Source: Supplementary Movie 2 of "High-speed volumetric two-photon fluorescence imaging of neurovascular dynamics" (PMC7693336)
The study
The authors use a two-photon microscope with an axially stretched (Bessel) focus to image whole volumes of brain vasculature in head-fixed, awake mice through a cranial window over the left visual cortex, and test what it can measure about vessels and blood flow.

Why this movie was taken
It is a one-minute recording of vessels under fixed ambient light, with no stimulus described. The blood plasma is labelled with injected 70-kDa dextran-Texas Red, shown in grayscale (linear); blood cells are unlabelled and appear dark. Each frame is a projected view of a 1.4 mm × 1.4 mm × 0.1 mm volume, 0–100 µm below the pia surface, so vessels at different depths overlap. Recorded at 15 volumes per second; each frame averages 5, so about 0.33 s apart. The inset (lower left) enlarges the small white box (lower right). Scale bars 200 µm (main), 20 µm (inset); clock in seconds. The genotype of this mouse is not stated.

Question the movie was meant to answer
Do the width and brightness of vessels change over one minute, and if so, where, when and in which direction?

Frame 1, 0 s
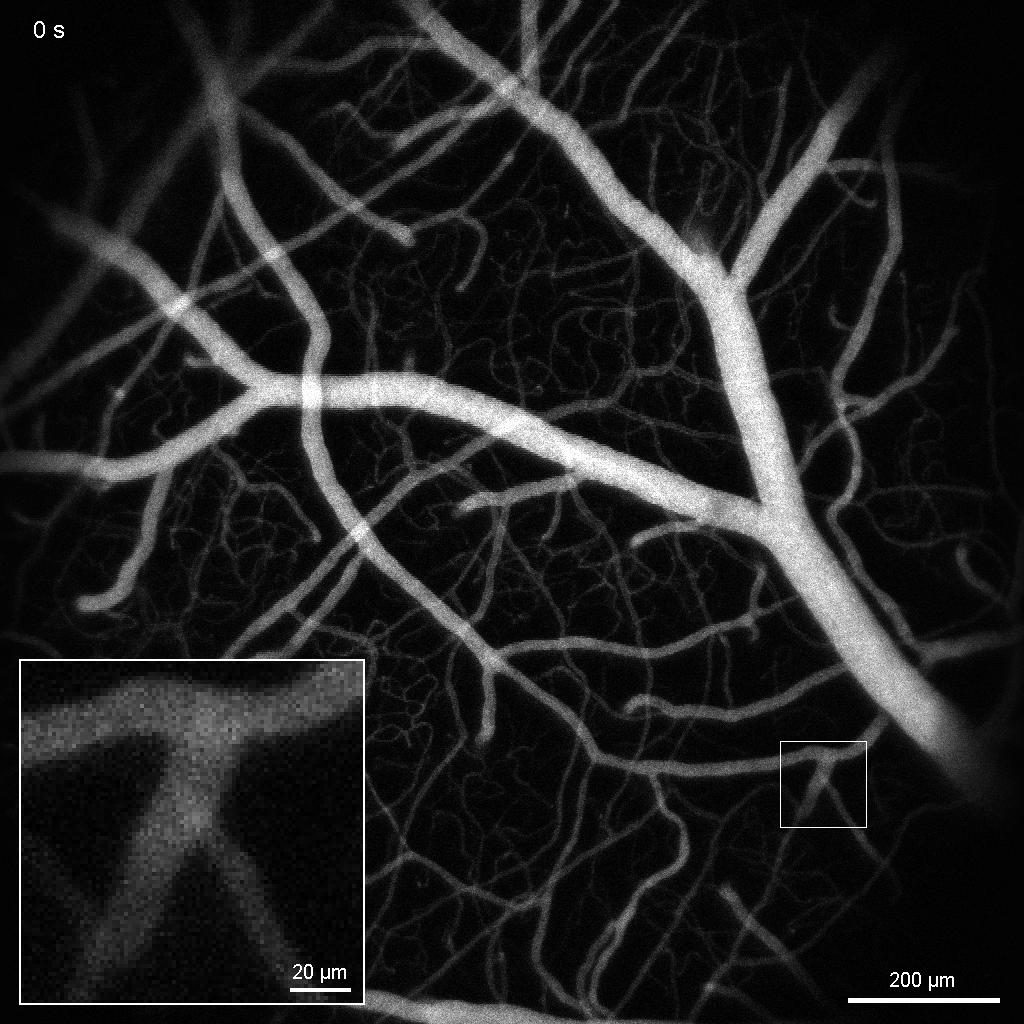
This is the blood supply of the superficial visual cortex in an awake mouse. Pial arterioles carry blood across the surface and send branches down into the tissue, capillaries exchange oxygen and nutrients there, and venules collect the blood into surface veins. Smooth muscle around arterioles sets their calibre, and small changes matter because resistance depends steeply on diameter. In other awake mice, spontaneous arterial-wall oscillations lie between 0.05 and 0.25 Hz, strongest near 0.1 Hz and weakest in veins (PMC12361817), and small body movements drive much of the resting vascular signal (PMC8802326). This minute tests whether such spontaneous changes occur here.

The broad tree whose tributaries merge into a trunk roughly 60 µm wide is probably venous. The slimmer, evenly calibrated vessel crossing over or under it is probably a pial arteriole; its course leads to the boxed junction, where branches about 10–20 µm wide leave it. Blunt-ended vessels probably dive below the imaged 100 µm, and fine capillary loops fill the spaces between.

The larger vessels are continuously filled with labelled plasma, and the dark tissue between them shows no obvious dextran leak. Because projected signal sums plasma through depth, a dilating vessel should brighten as well as widen. One frame gives only the starting calibre, not whether tone is rising or falling.

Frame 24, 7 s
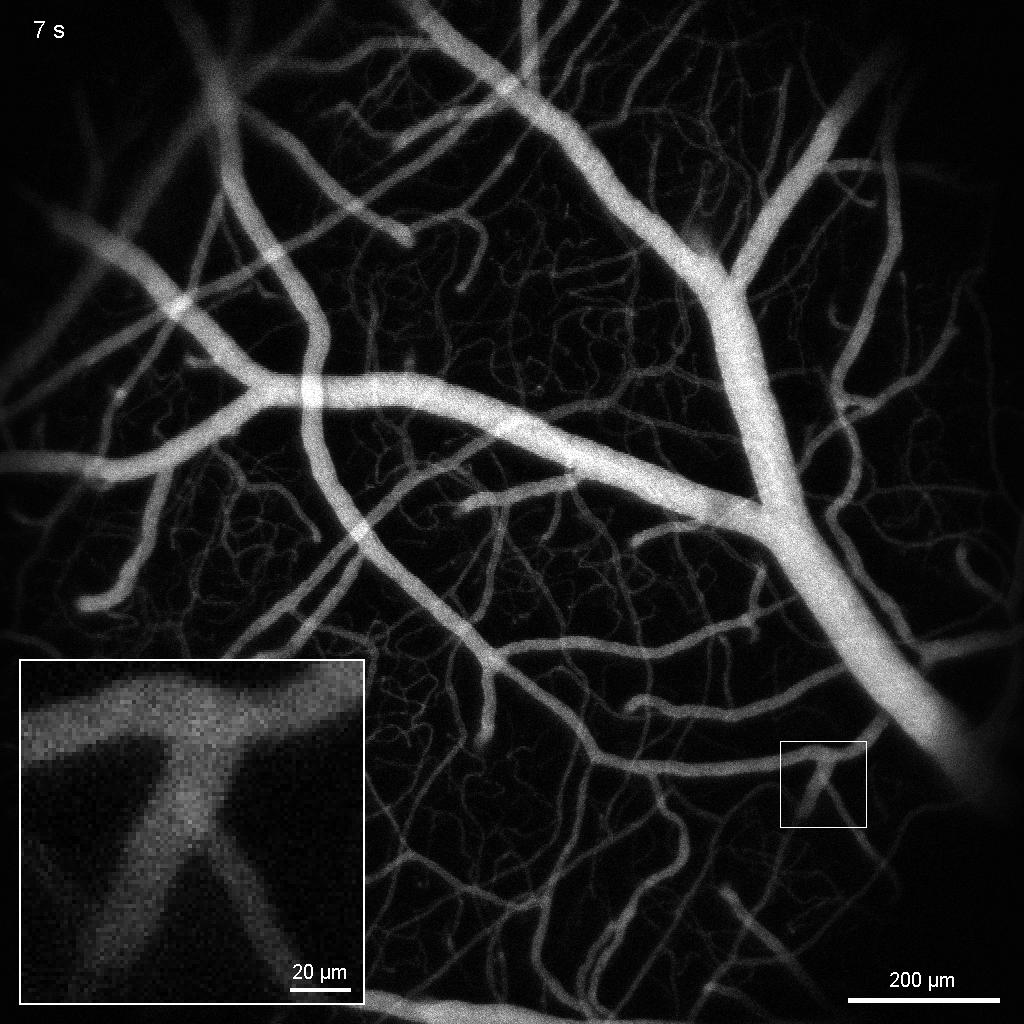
The arterial supply is already changing tone. A shallow swell of under a micrometre passes at about 3 s, and then a clearer relaxation follows. At the boxed junction the parent vessel widens from about 15 to 17 µm by 6–7 s and has just begun to slim again, while the stem below it gains 1–2 µm and the stouter branch about 1 µm. Upstream, the long probable arteriole narrows slightly to about 5.5 s, then widens by about 2 µm and is still widening at 7 s, so it trails the junction by about a second. A small fall in smooth-muscle calcium, letting blood pressure stretch the wall, is the likeliest cause.

The large venous trunk stays within a micrometre of 60 µm and does not brighten, which argues against a general rise in plasma signal. The arterial response is therefore not confined to the box, although its pieces are not yet fully in step. Flow cannot be judged, since averaging blurs the passage of blood cells. A single swell cannot show a rhythm, so slow vasomotion remains possible but untested.

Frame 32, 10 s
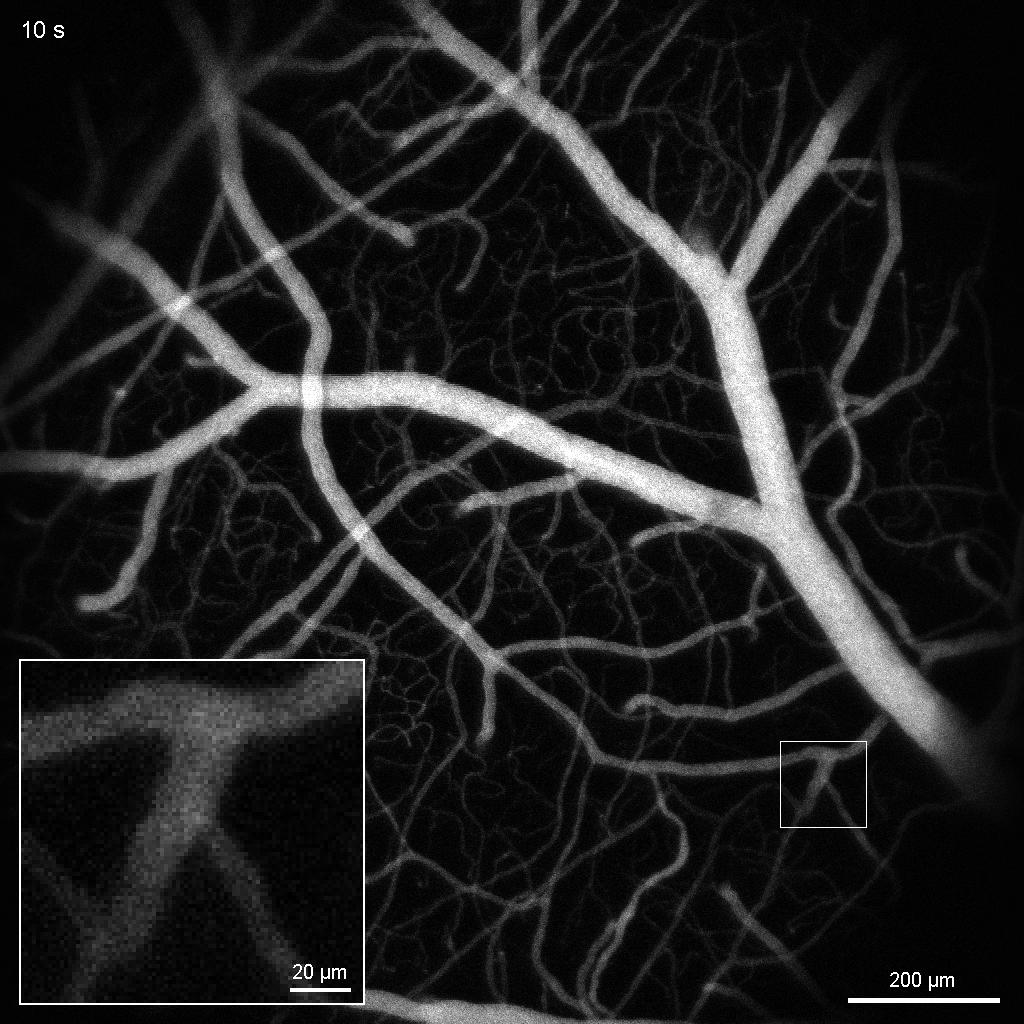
The arterial branches at the boxed junction now constrict, reversing the relaxation seen at 7 s. The parent vessel slims from about 16 to under 14 µm, the stem and stouter branch by about 2 µm, and the finer side branch by nearly 1 µm, and all dim as they hold less labelled plasma. The long upstream arteriole reaches its widest near 8 s, then loses about 2 µm by 10 s. A second arteriole beyond the venous trunk, with no visible link to this one, slims by about a micrometre.

The large venous trunk keeps its width and brightness, so a general loss of plasma signal is unlikely. Rising smooth-muscle calcium and actomyosin contraction probably cause the narrowing, perhaps as a phase of vasomotion or a return from brief arousal; neither calcium nor behaviour is measured here. Narrowing on both sides of the vein points to a signal wider than one branch point. It would raise resistance across much of the visible arterial supply, though flow itself is not shown.

The fine capillaries hardly change in clarity, so a brain shift explains little of the dimming.

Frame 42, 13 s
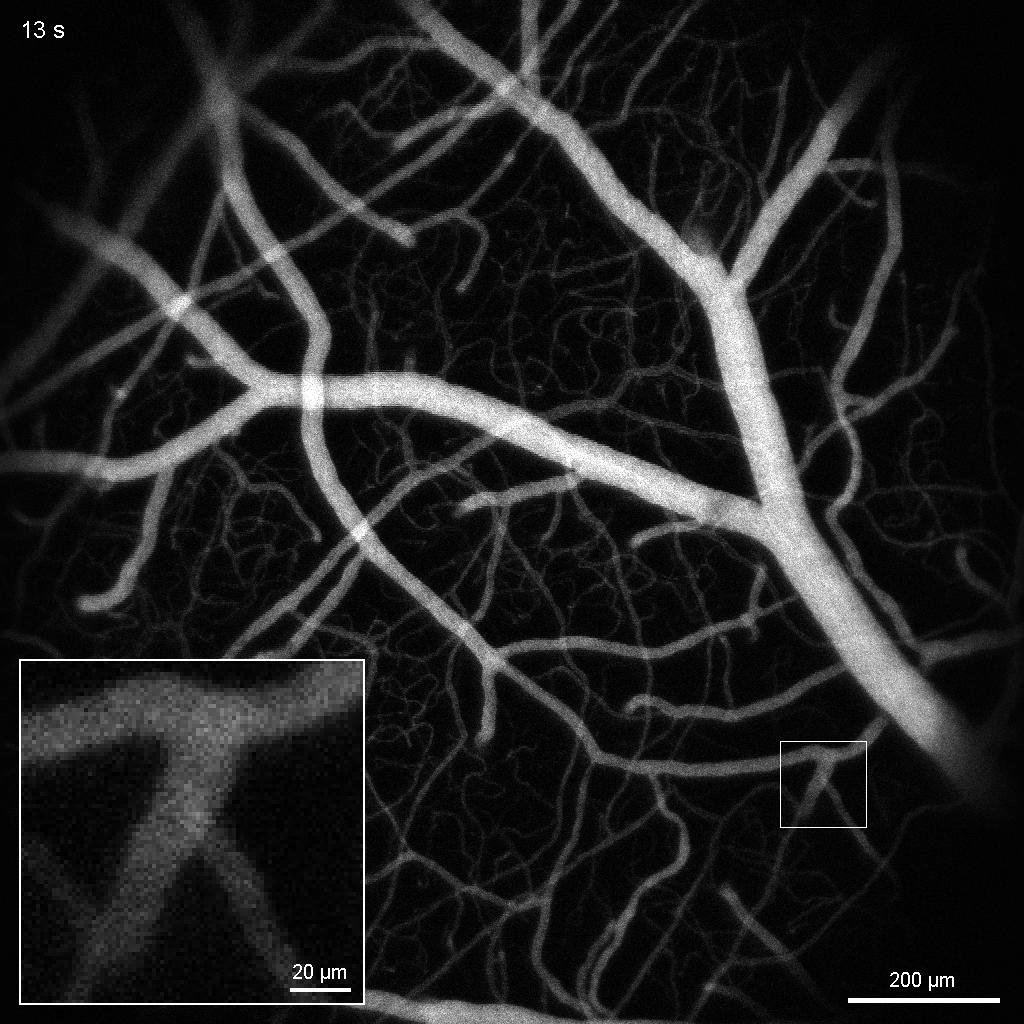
The arterial branches at the boxed junction relax again, so the narrowing was transient. The low point comes at about 11 s. By 13 s the parent vessel, stem and stouter branch are each wider by about 2.5 µm, with edges moving apart on both sides, and the finer side branch gains more than 1 µm; all hold more labelled plasma. The long upstream arteriole lies at its narrowest, about 19.5 µm, until 12 s, then widens by nearly 2 µm and is still widening. The arteriole beyond the venous trunk widens by about 2 µm at the same time, while the trunk stays the same.

Smooth-muscle calcium probably fell, easing actomyosin tension so that blood pressure stretched the wall. Rapid reversal within a few seconds fits spontaneous vasomotion, but one swing does not establish a rhythm. The relaxation spans arterioles on both sides of the vein, so a shared drive such as movement or arousal is as good a candidate as a local oscillator. Paired widening and brightening of arterioles beside unchanged veins makes a brain shift unlikely. Wider branches should lower resistance, although flow is not measured here.

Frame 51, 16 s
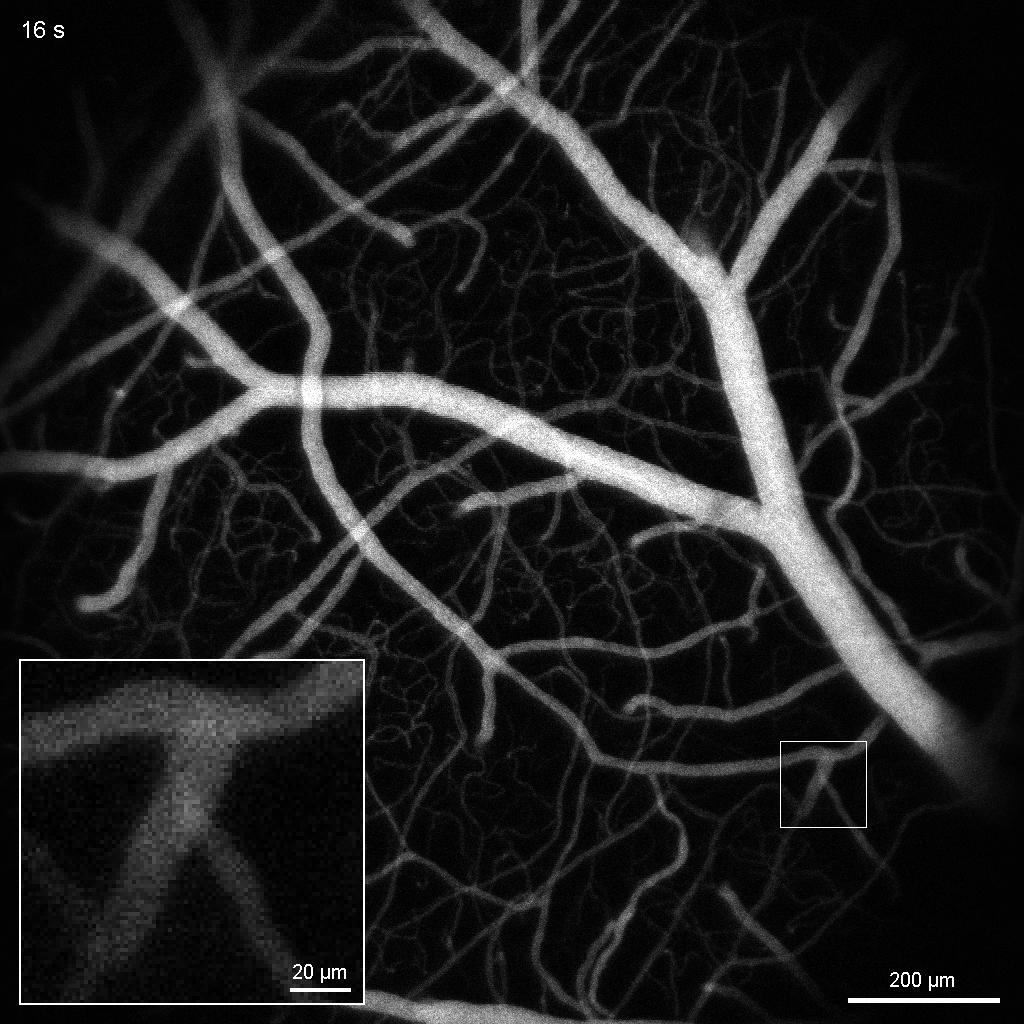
The arterial branches at the boxed junction tighten again, ending the relaxation seen at 13 s. They are widest at about 14 s. By 16 s the parent vessel, stem and stouter branch are each narrower by about 2 µm and dimmer, and the finer side branch loses about 1 µm. The long upstream arteriole peaks slightly later, near 14.5 s, and then slims by 1–2 µm. The arteriole beyond the venous trunk slims by about 2 µm, while the trunk keeps its calibre. All of them are still narrowing.

Smooth muscle is probably regaining calcium-driven tension. The two wide phases, near 7 and 14 s, are about 7 s apart, which strengthens the case for vasomotion and is a little faster than the 0.1 Hz that dominates elsewhere. Two swings could still reflect repeated brief movements or arousal, and the shared timing on both sides of the vein leaves that open.

The capillary bed keeps its clarity throughout, so the constriction is not a by-product of the brain shifting in depth.

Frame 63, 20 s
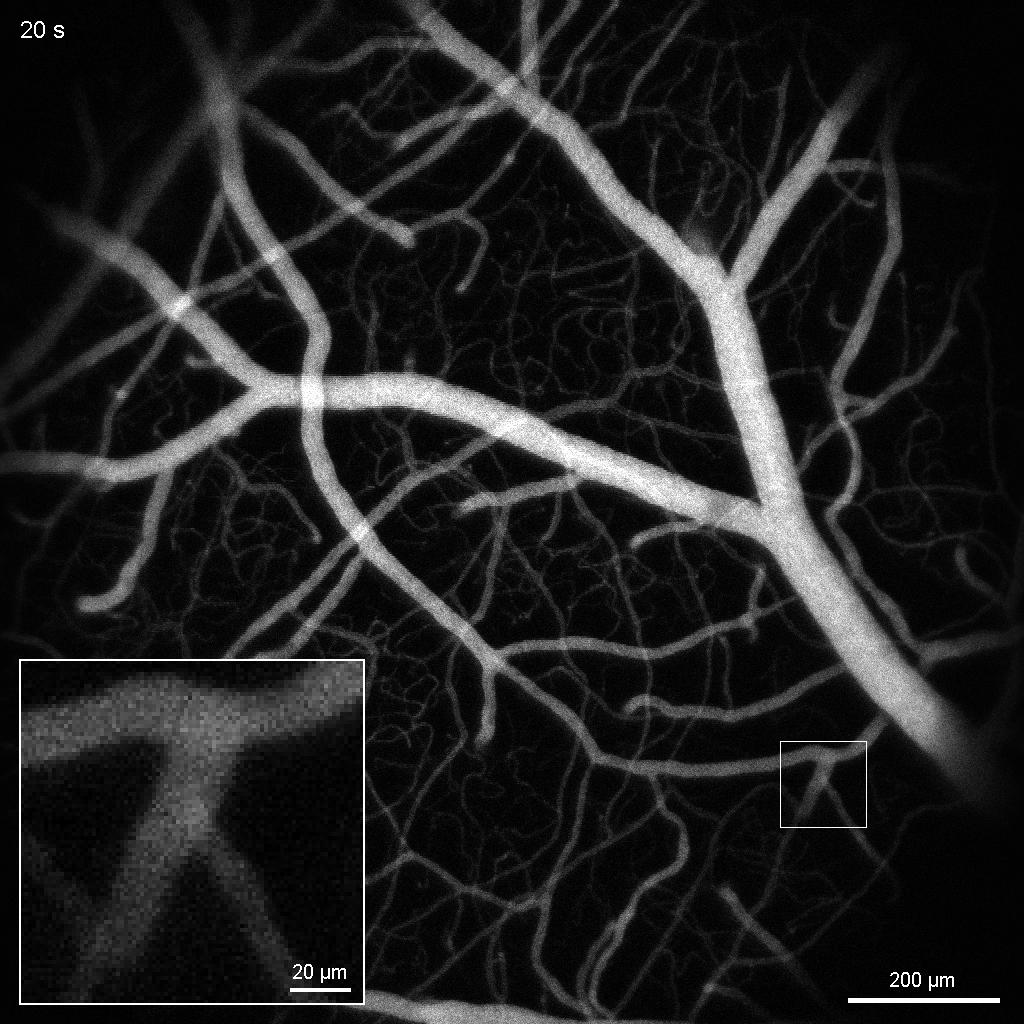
The arterial branches at the boxed junction complete another constriction and relax again. The parent vessel is narrowest, just under 13 µm, at about 18 s. By 20 s it has widened by about 3.5 µm, the stem by about 2 µm, the stouter branch by nearly 2 µm and the finer side branch by about 1 µm, all holding more labelled plasma. The long upstream arteriole follows closely, from under 20 to nearly 23 µm, and the arteriole beyond the venous trunk widens by almost 3 µm. The venous trunk holds its calibre.

The low points, at about 11 and 18 s, are 7 s apart, as are the wide phases, giving roughly 0.14 Hz. Smooth-muscle calcium is probably cycling, with tension falling again now. The swing is as large far upstream as at the junction, so the oscillation belongs to the arterial tree rather than to this branch point. Electrical coupling along the wall could unite one tree, but unison with a vessel beyond the vein favours an input that reaches both. Two cycles favour a rhythm but cannot exclude repeated arousal or movement.

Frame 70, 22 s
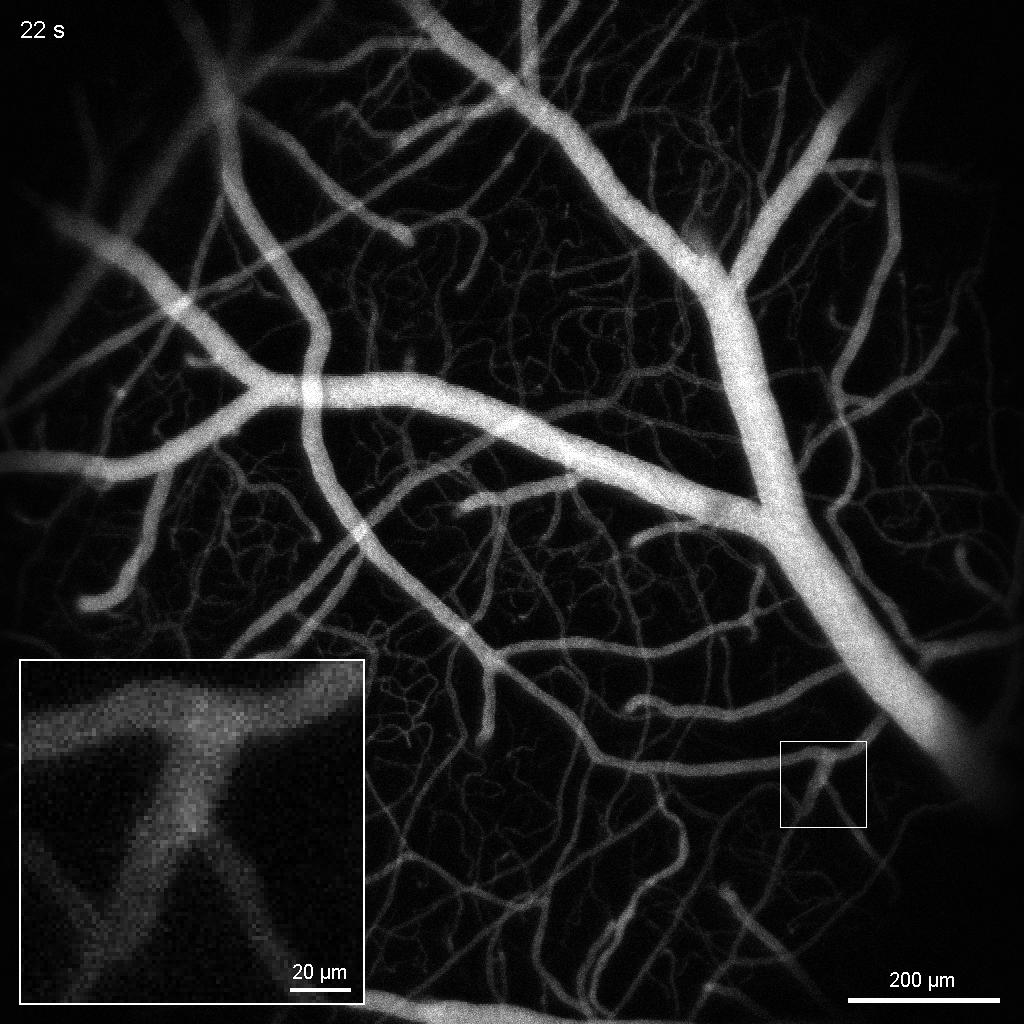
The arterial branches at the boxed junction begin a third constriction, so the relaxation at 20 s was again brief. The parent vessel, stem and stouter branch stay wide until about 21.5 s. By 22 s they are roughly 1–2.5 µm narrower and dimmer as they hold less labelled plasma, and the finer side branch slims by nearly 1 µm. The long upstream arteriole slims by 2 µm and the arteriole beyond the venous trunk by about 1.5 µm over the same second or so, while the trunk keeps its calibre.

Smooth muscle is probably raising its calcium and tension again. Narrowing has now started at about 8–9, 15 and 21–22 s, a spacing of 6–7 s, which strengthens the case for a vasomotor rhythm somewhat faster than 0.1 Hz and shared by the visible arterioles. The low point of this cycle may not have been reached.

Capillary clarity across the field changes by only a percent or two, too little for a brain shift to account for the narrowing.

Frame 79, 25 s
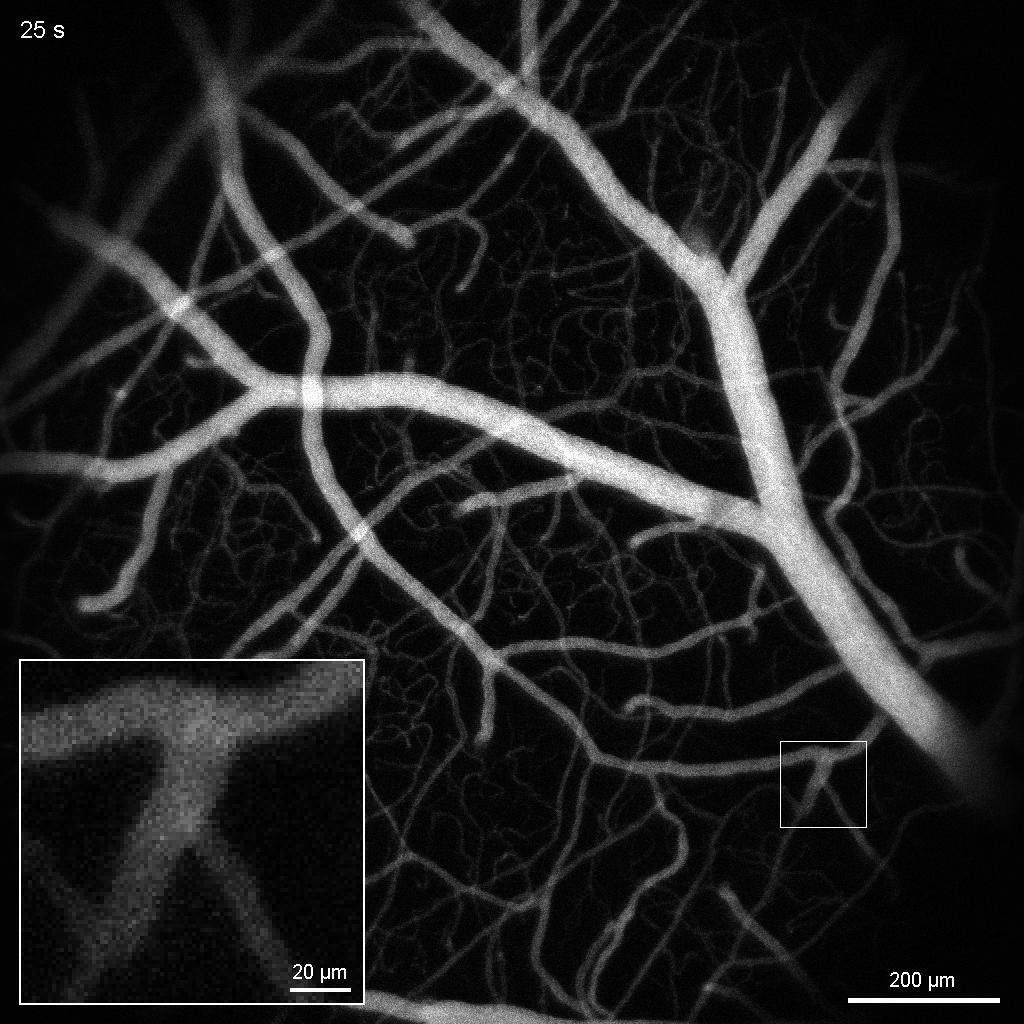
The arterial branches at the boxed junction finish a third constriction, about as deep as the earlier ones, and begin to relax. The parent vessel is slimmest, about 13 µm, at 24 s. By 25 s it is roughly 2.5 µm wider, the stem and stouter branch have gained about 2 µm, and the finer side branch about half a micrometre. The long upstream arteriole widens by about 1 µm from its low of 19.5 µm, and the arteriole beyond the venous trunk by about 1.5 µm. The trunk keeps its calibre to within a micrometre, so the swing is arterial and widespread.

Smooth-muscle tension is probably easing again as calcium falls. Low points now lie near 11, 18 and 24 s, about 6–7 s apart, which supports a vasomotor rhythm around 0.15 Hz. Repeated arousal or movement remains possible because behaviour was not recorded here.

The capillary bed loses at most a couple of percent of its clarity as the arterioles refill. That makes brain shift an unlikely cause of the calibre swings.

